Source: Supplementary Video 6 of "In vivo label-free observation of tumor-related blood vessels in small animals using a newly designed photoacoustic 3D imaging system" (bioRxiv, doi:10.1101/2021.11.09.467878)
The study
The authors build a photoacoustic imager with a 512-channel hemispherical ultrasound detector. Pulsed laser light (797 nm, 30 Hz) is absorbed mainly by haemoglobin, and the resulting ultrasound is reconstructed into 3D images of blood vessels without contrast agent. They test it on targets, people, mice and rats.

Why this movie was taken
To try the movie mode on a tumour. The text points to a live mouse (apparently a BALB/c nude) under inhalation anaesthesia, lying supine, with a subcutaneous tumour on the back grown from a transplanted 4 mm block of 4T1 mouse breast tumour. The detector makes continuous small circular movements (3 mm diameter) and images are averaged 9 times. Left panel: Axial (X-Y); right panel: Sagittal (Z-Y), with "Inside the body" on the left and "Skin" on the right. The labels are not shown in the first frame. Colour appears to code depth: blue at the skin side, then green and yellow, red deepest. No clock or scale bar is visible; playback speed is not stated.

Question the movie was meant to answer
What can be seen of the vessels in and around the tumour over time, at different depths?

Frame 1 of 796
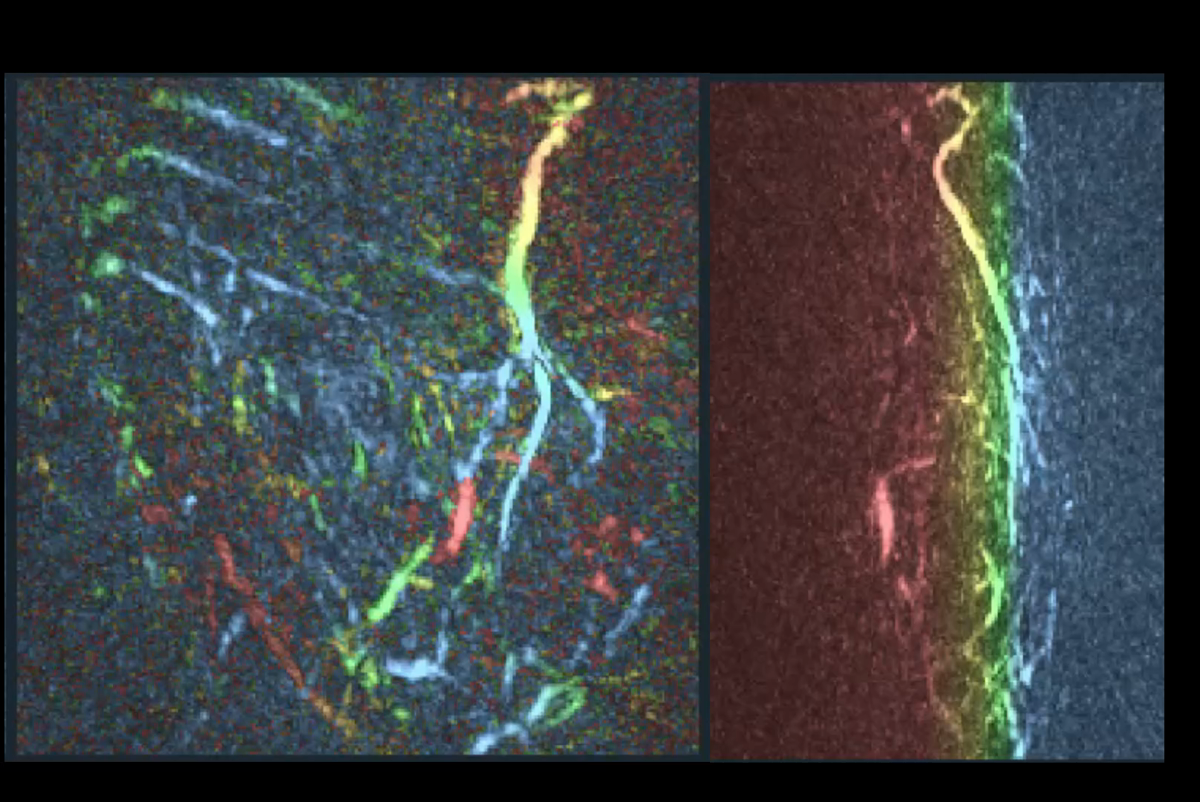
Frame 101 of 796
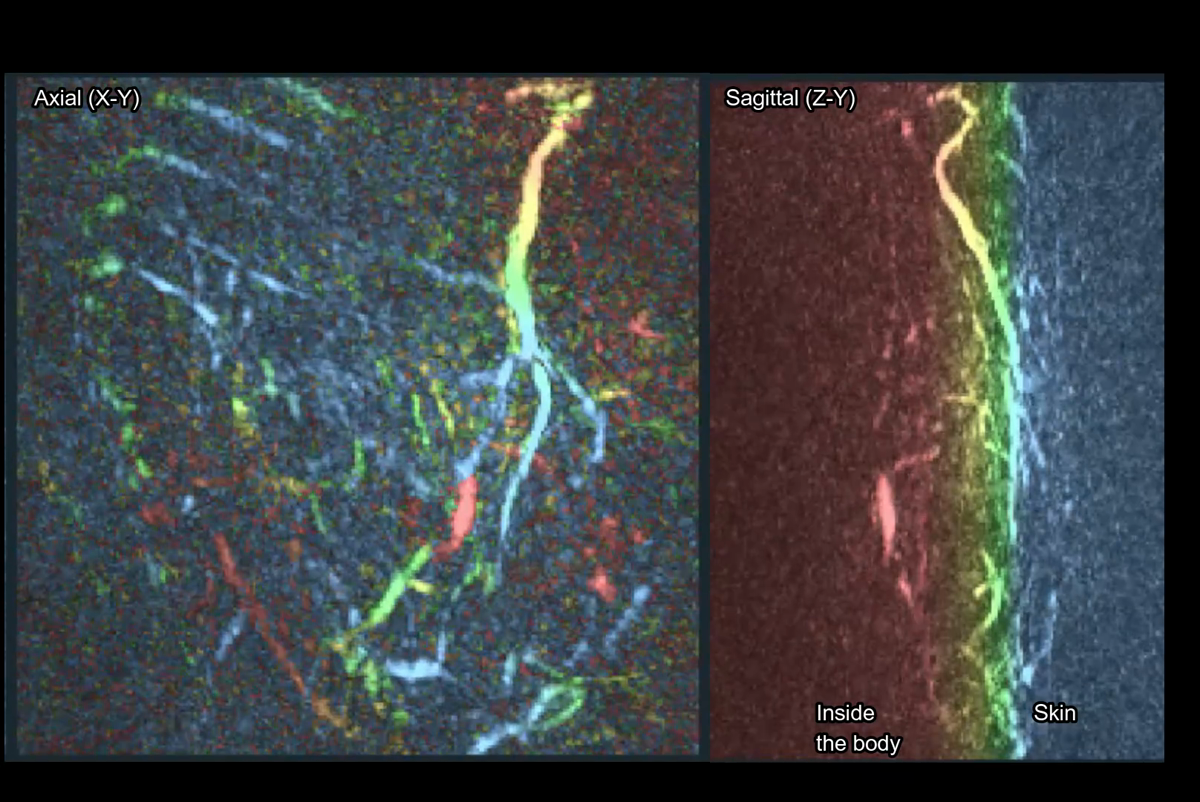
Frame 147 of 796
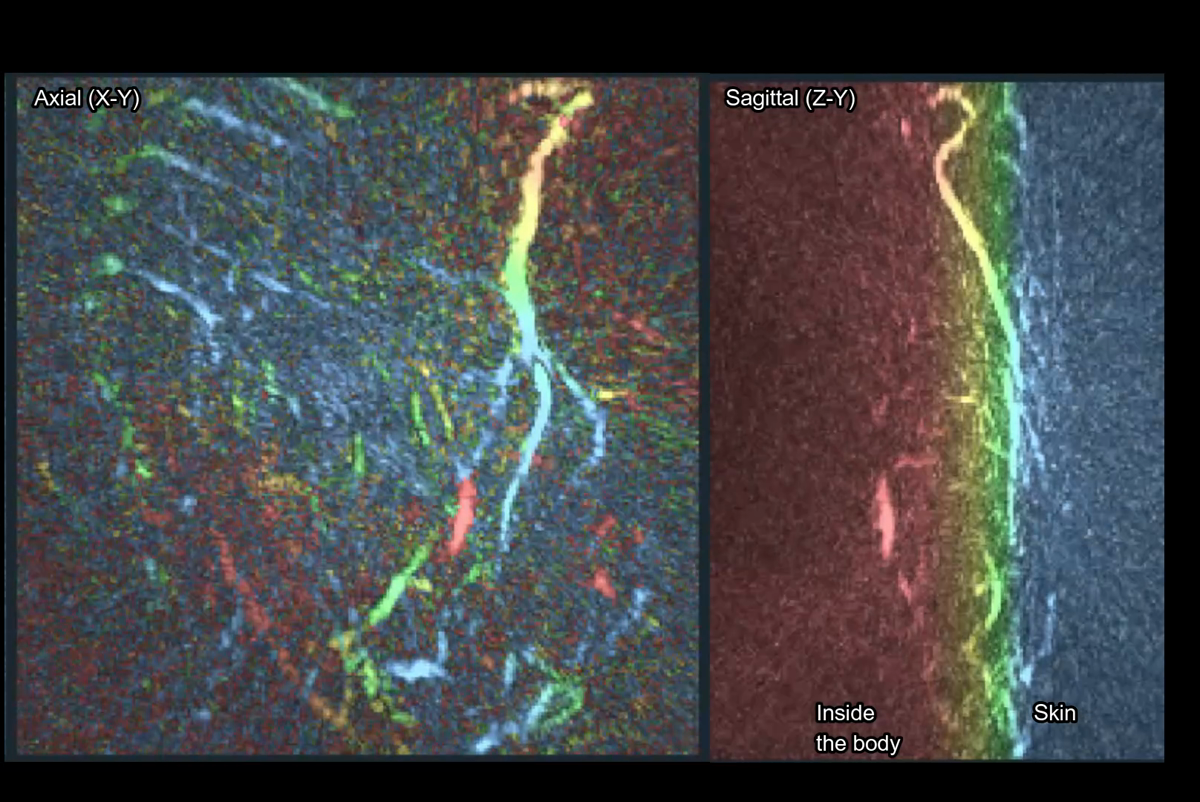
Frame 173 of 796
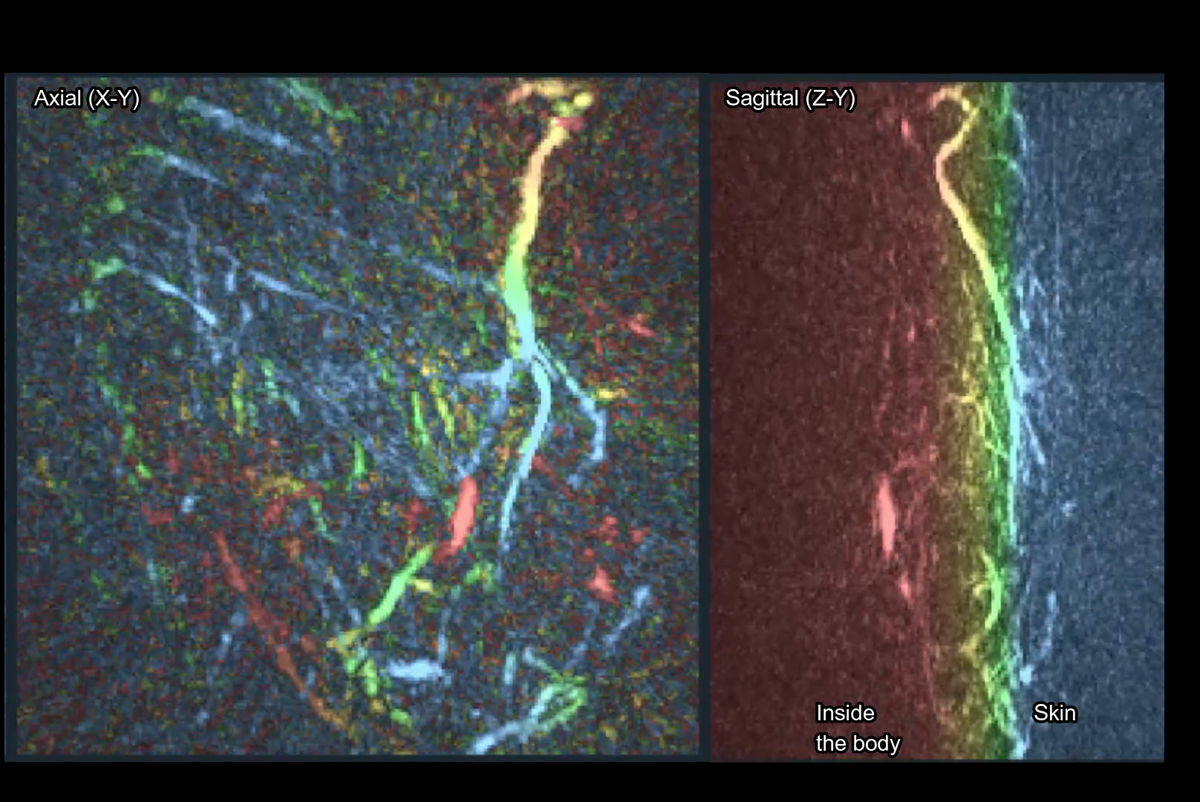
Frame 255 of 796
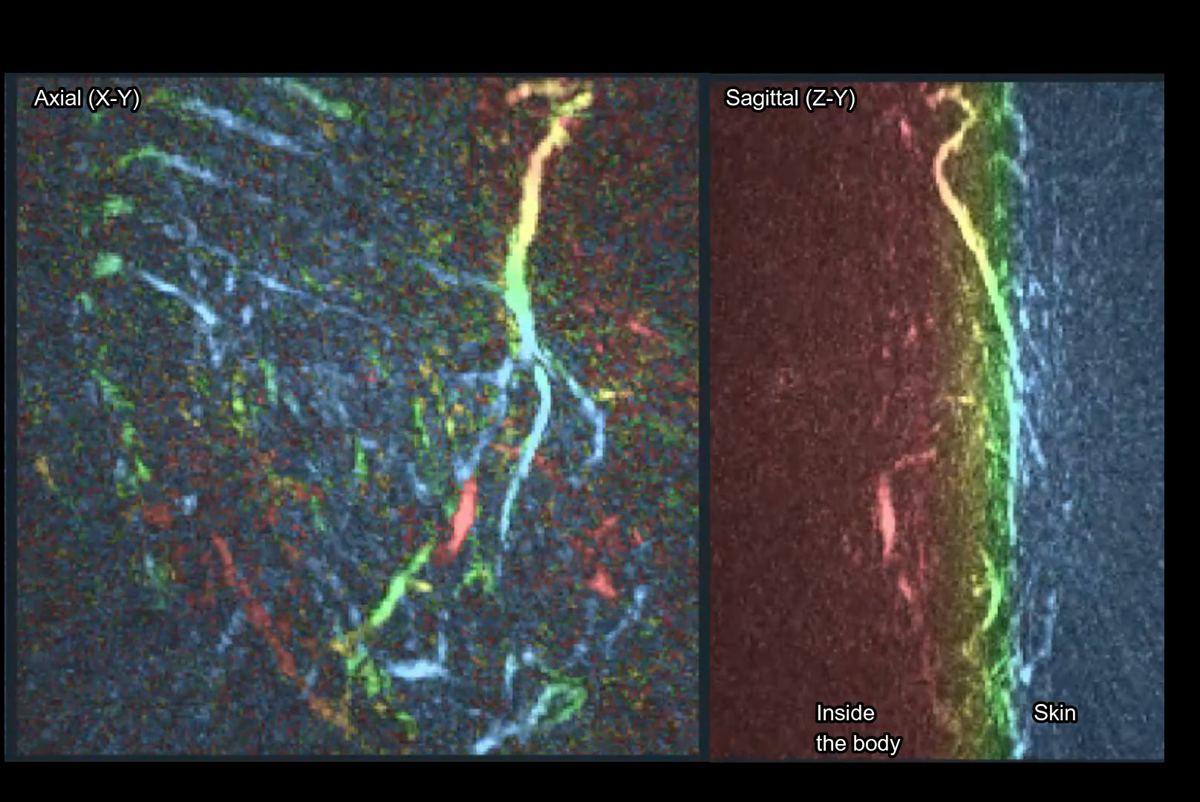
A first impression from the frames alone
Neighbouring deep vessels move by different amounts and in different directions, suggesting shear or rotation. The arm travels about 1.3 of its own widths, largely parallel to the skin and away from the segment. The thick segment rocks by only about a fifth of its width along depth, and the shallow branches hardly move. A uniform push toward the skin would move neighbouring deep vessels alike. A sliding fascial plane, a rotating tissue block or an anchored segment could explain the difference. If the motion is real, the boundary between still and moving vessels might show where the tumour and subcutis glide over, or are tethered to, the body wall. That would make motion a label-free mechanical contrast, although this use is a guess.

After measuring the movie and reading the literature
Deep vessels near a tumour move out of step
In one movie of one anaesthetised mouse, a deep vessel in the tumour region swings along the body about every 2.5 seconds, a thick vessel beside it makes a smaller, out-of-step movement at the same rhythm, and a few other deep vessels move little or not at all; the cause was not tested, and a nearby moving organ such as the gut is the likeliest guess.

What cannot be tested comes first. The movie gives two projections of one mouse, without volumes, breathing record, visible tumour edge or second animal. The claims of shear, tethering or a sliding plane therefore stay untested. What can be tested is whether vessels move differently, and they do.

I tracked pieces of about thirty vessels in both panels. One deep vessel, the arm, swings along the body axis by 8-9 pixels over nine regular cycles of 74-80 frames, and the two panels agree (r=0.97). The thick segment beside it moves at the same rhythm with 27% of the arm's amplitude along the body, about a third of a cycle out of step. None of 2,000 surrogates reached its amplitude on any axis. Of two other deep vessels whose depth overlaps the arm, one shows no motion above background and one moves 8% as much. Shallow branches move about half a pixel.

The reader's description needs narrowing. The segment does not move only in depth; its motion is about equal on three axes. "Opposite" is too strong: the two are out of step and only partly opposed. They are also less close than the sagittal view suggests, since the axial panel puts them side by side. The arm moved about 0.8 of its width by my measure, not 1.3.

The mechanical reading is half supported. Motion depending only on depth is contradicted. One block rocking rigidly about one fixed axis is unlikely, because it would put vessels exactly in or opposite step, and the segment's halves move alike. Local deformation remains. The arm also appears to tilt, although its measured travel by depth is uneven.

The paper already reports this motion, marks the arm in Fig. 8d-e, gives 2.5 s and proposes gut peristalsis. It does not compare vessels. A gut loop or its vessels fits a local, regular movement, but mouse small-intestine rates are nearer 37 per minute than 24. Slow breathing under anaesthesia remains possible. The detector's circular motion is a poor explanation because nearby vessels hardly move, but its period is not stated.

Unequal organ motion is known from fast photoacoustic imaging of the mouse trunk, and slip at tumour margins is already mapped by MR elastography. None of four other movies opened holds a comparable time series. What is new is a measured amplitude ratio and phase difference between two vessels in one animal. Its use as a tumour-adhesion contrast is speculation.

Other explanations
1) Slow breathing moving organs unequally (about 0.3). For: one mouse SPECT study set deep isoflurane at 40-45 breaths/min (PMC10769950, abstract only), and this mouse's rate is not reported. Against: 24/min is slower still; the waveform is near-sinusoidal; rib-side vessels hardly move. A weak separate 12-frame component (150/min at 30 fps) could be the breath or the detector's circle; I cannot tell.
2) Gliding fascial plane or tumour-body-wall slip or tether (about 0.1). Unequal motion fits, but a few vessels cannot separate slip from smooth strain, and neither tumour margin nor fascia is visible.
3) Rigid rotation of one block (about 0.05). Against: intermediate phase and the segment's two halves moving alike. A moving or oblique axis was not tested.
4) Artefact of the 3 mm detector circle, sound-speed error, averaging or projection (about 0.05). Against: panels agree at r=0.97, nearby vessels are nearly still, and vessels move out of phase. Held frames (72 of 397 steps) cannot produce this. The circle's period is not given, so it could not be compared directly. Projection does exaggerate arm-segment closeness.
5) Heartbeat-driven motion: rejected, far too slow.

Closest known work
Nearest: source preprint 10.1101/2021.11.09.467878 (opened): same movie, motion, period and peristalsis guess. Left as new: only the measured amplitude ratio (27%) and phase difference (about 120 degrees) between two vessels, and the weak motion of other deep vessels.
PMC12627095, 3D-PanoPACT (opened by passages): 4D photoacoustic imaging of the mouse trunk shows organs squeezed and displaced with each breath; same kind, but breathing and not a tumour.
PMC11198761 (opened by passages): MR-elastography slip interface imaging judges meningioma adhesion from shear strain; the proposed use already exists, with imposed vibration, MRI and human brain.
PMC7817771 (opened by passages): gut contraction rates, used as a test.
PMC7484818 and PMC6610233 (abstracts only): liver vessel and tumour motion correlation in MR cine; photoacoustic vessel tracking under compression.

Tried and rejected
First batch tracker returned no output; replaced by FFT template matching. The upper axial arm box hit its search limit in 27% of frames and is not used; the sagittal second arm piece did so in 2%. Axial ridge tracing by column locked onto static vessels, and the right-arm box gave no motion above null, so the arm's right end is unmeasured. Dense tile flow used only for location and phase; amplitudes are biased low. No distant repeated frames, so no loop. The 12-frame component is weak and unassigned. 30 fps was not read from the file; it is inferred from 74 frames matching the stated 2.5 s. Arm x motion (1.25 px axial) may be a template effect of a slanted vessel.

